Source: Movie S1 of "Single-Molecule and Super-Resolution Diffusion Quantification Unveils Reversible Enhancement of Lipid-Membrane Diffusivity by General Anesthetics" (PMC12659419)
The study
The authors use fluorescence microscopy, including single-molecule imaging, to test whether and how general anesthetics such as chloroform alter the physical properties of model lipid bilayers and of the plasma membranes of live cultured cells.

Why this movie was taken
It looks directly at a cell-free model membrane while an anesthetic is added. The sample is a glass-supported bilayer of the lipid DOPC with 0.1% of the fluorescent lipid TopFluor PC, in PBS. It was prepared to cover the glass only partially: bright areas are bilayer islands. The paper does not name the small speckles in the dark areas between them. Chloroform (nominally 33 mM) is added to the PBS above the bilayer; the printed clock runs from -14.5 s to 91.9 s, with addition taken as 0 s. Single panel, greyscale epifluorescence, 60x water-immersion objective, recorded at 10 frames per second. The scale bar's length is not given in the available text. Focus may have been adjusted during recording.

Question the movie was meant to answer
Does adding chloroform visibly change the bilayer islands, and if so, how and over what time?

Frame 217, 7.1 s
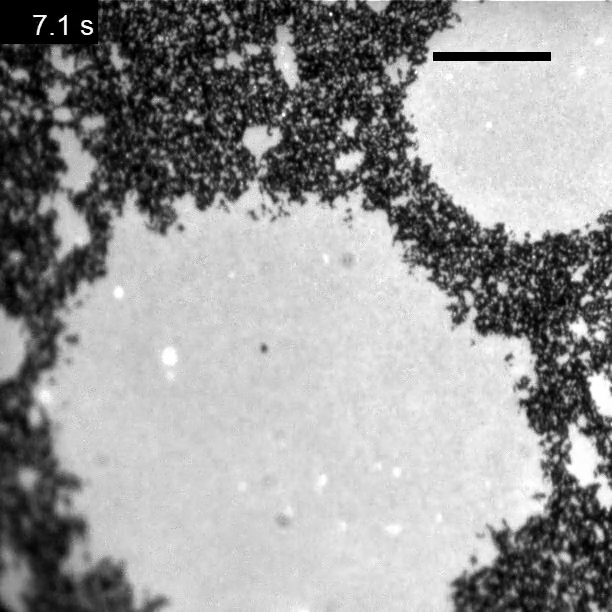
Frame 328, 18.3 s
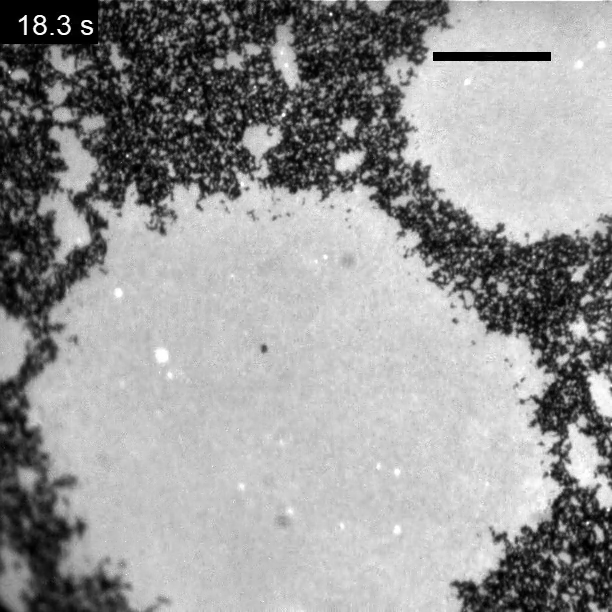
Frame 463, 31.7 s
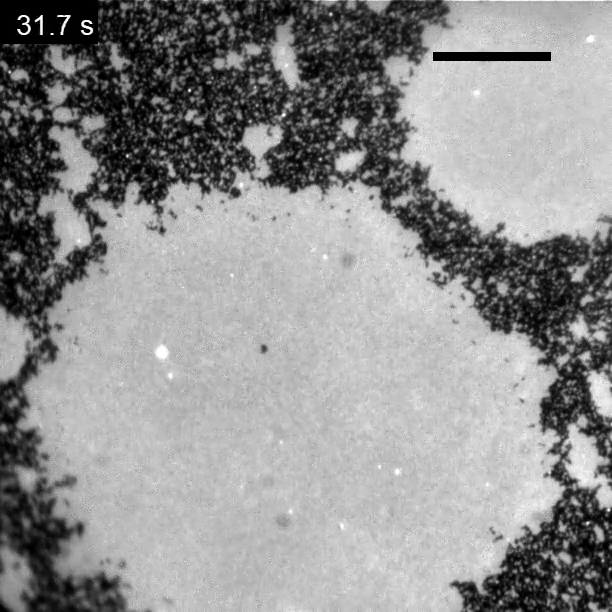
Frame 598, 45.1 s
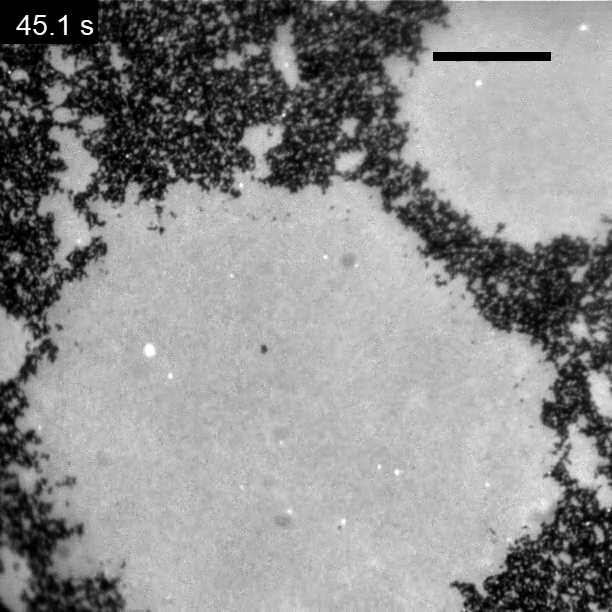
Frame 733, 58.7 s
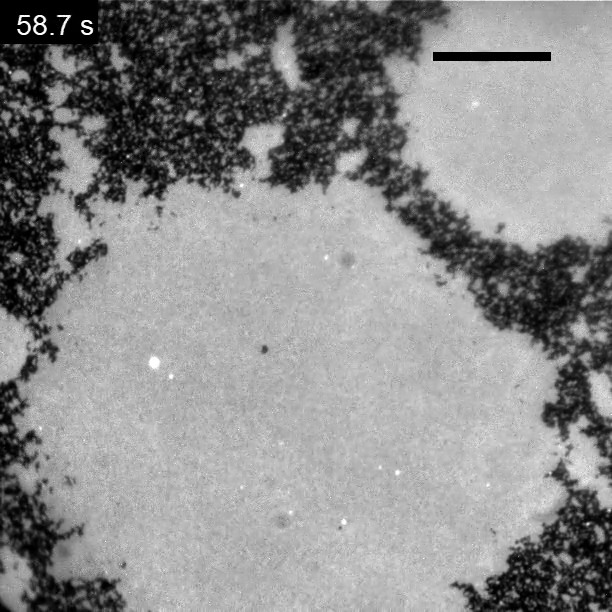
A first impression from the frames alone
Chloroform-timed spreading of two separate bilayer islands by a similar, large fraction of their area. Frames: every notch holds for about 15 s before addition. Both borders then start outward at about 1.5-2 s, and by the notes' estimates each island ends roughly 20-25% larger without retreating. Knowledge: elastic stretch of a few percent ruptures a bilayer, so stretch alone cannot supply this. Inference: similar fractional gain in islands of different size suggests a change throughout the sheet (chloroform inserting, more area per lipid) rather than a fixed edge speed. This is the central effect, but there is no chloroform-free addition here.

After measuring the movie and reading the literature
Chloroform enlarges membrane patches in proportion to size
After chloroform is added, two large membrane patches on glass and all 15 small isolated patches measured in this one recording grow, mostly by 10-30% of their own area. This fits swelling of the whole sheet better than edges creeping outward at one fixed speed, although no chloroform-free addition was filmed.

One limit comes first: neither movie nor any described control adds PBS without chloroform, so cause is inferred from timing in a single addition. The observation is confirmed; the interpretation is well supported in its 'whole sheet, not fixed edge speed' part and untested in its chemical part.

Before addition the borders are still: edge drift is about 0.01 px/s, and 0 of 15 isolated islets grow by more than 5%. Movement begins between 0.5 and 3.5 s. By 45 s the large and upper-right islands have gained 22% and 20%, and by 88 s 27% and 24%. No tested part of either border ends more than 2 px behind its start.

The reader's refuting test, gain scaling with perimeter, can be run inside the movie. The larger island's edge advances about twice as far as the smaller's at all six times, against a radius ratio of 1.7-1.8. All 15 of 15 isolated islets also grow, by a median of 15-17% at 45 s across three thresholds. Blurring and dimming the early image to mimic late focus gives almost no false growth, whereas a simulated 1 px edge advance reads as 20%. A 10 px advance, as seen in the upper-right island, would have enlarged them almost fivefold. Gained area scales with initial area, exponent 1.01 for all patches and 0.89 (0.62-1.44) for islets alone.

Some measurements count against an exact reading. Islets gain somewhat less than islands, and single islets range from 12 to 45%. Fronts engulf speckles on ground already about 30% as bright as an island, so islands acquire some lipid. Islands dim more than net expansion predicts, and unevenly from left to right.

The size is chemically reasonable: simulated DOPC expands 14.5% at two chloroforms per lipid and 30% at four. A fully covered bilayer throws out blobs and tubules within about 4 s.

The source paper reports the expansion, its ~20% size, one-minute course and explanation, and plots coverage and dimming. It does not report size scaling, nor remark on a stall at 23-32 s shared by islands and islets and visible in its own coverage curve. Uneven mixing would explain the stall but is unproven. The finding is real and essentially the paper's own; the islet test strengthens it and adds little beyond that.

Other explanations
(1) Edges advancing at one fixed speed (about 2%): predicts about +380% for islets, seen +16%; the islets-only exponent excludes 0.5. (2) Mechanical, thermal or osmotic effect of pouring in buffer (about 7%): not excluded by any control. Growth lasting to about 75 s argues against brief flow but not against all such effects; proportional gain does not by itself identify chloroform. (3) Uptake of speckle lipid as main cause (about 5%; a real minor contributor): fronts engulf speckles and leave healing pinholes, but swept zones are only about a third as bright as the islands, and islands dim. Islets also sweep speckles, so their 15% is not free of this. (4) Focus or threshold artefact (about 1%): mock blur gives about 0, three thresholds agree. (5) Elastic stretch of an unchanged bilayer: exceeds lytic strain of a few percent (established knowledge).

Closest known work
Nearest: PMC12659419 (source, opened): same movie, expansion and explanation; what is left is the per-island and islet size scaling and the shared stall. PMC3534722 (opened): simulated DOPC with chloroform, matching area per lipid increase; no islands, edges or kinetics. PMC6477617 (opened, passages): alcohols on supported vesicle layers by QCM-D; cites alcohol-induced membrane area expansion (Ly and Longo 2004, not opened) but shows no patch spreading. PMC11869362 (abstract only): SLB growth by vesicle deposition, which adds lipid. The source cites area expansion and tubules for high-dose ibuprofen; that paper was not found in two searches.

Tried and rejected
Thresholded component areas were not used for final gain because merging inflates the large island to +29%. A first edge script returned nothing and was rewritten. Brightness as strict lipid conservation was dropped: the field sum falls to 0.86, islands cross the frame and dimming is position-dependent. The final circle fit of the cropped upper-right island was discarded (its centre shifts). Islet gains after 45 s are not used as isolated values: merging spreads the range to 15-100% by 85 s. Selecting isolated islets removes those beside the advancing fronts; including all 24 raises the 45 s median from 16% to 21% and does not rescue the fixed-speed model. The combined exponent leans on the two large islands; the islets-only exponent is looser (0.62-1.44).

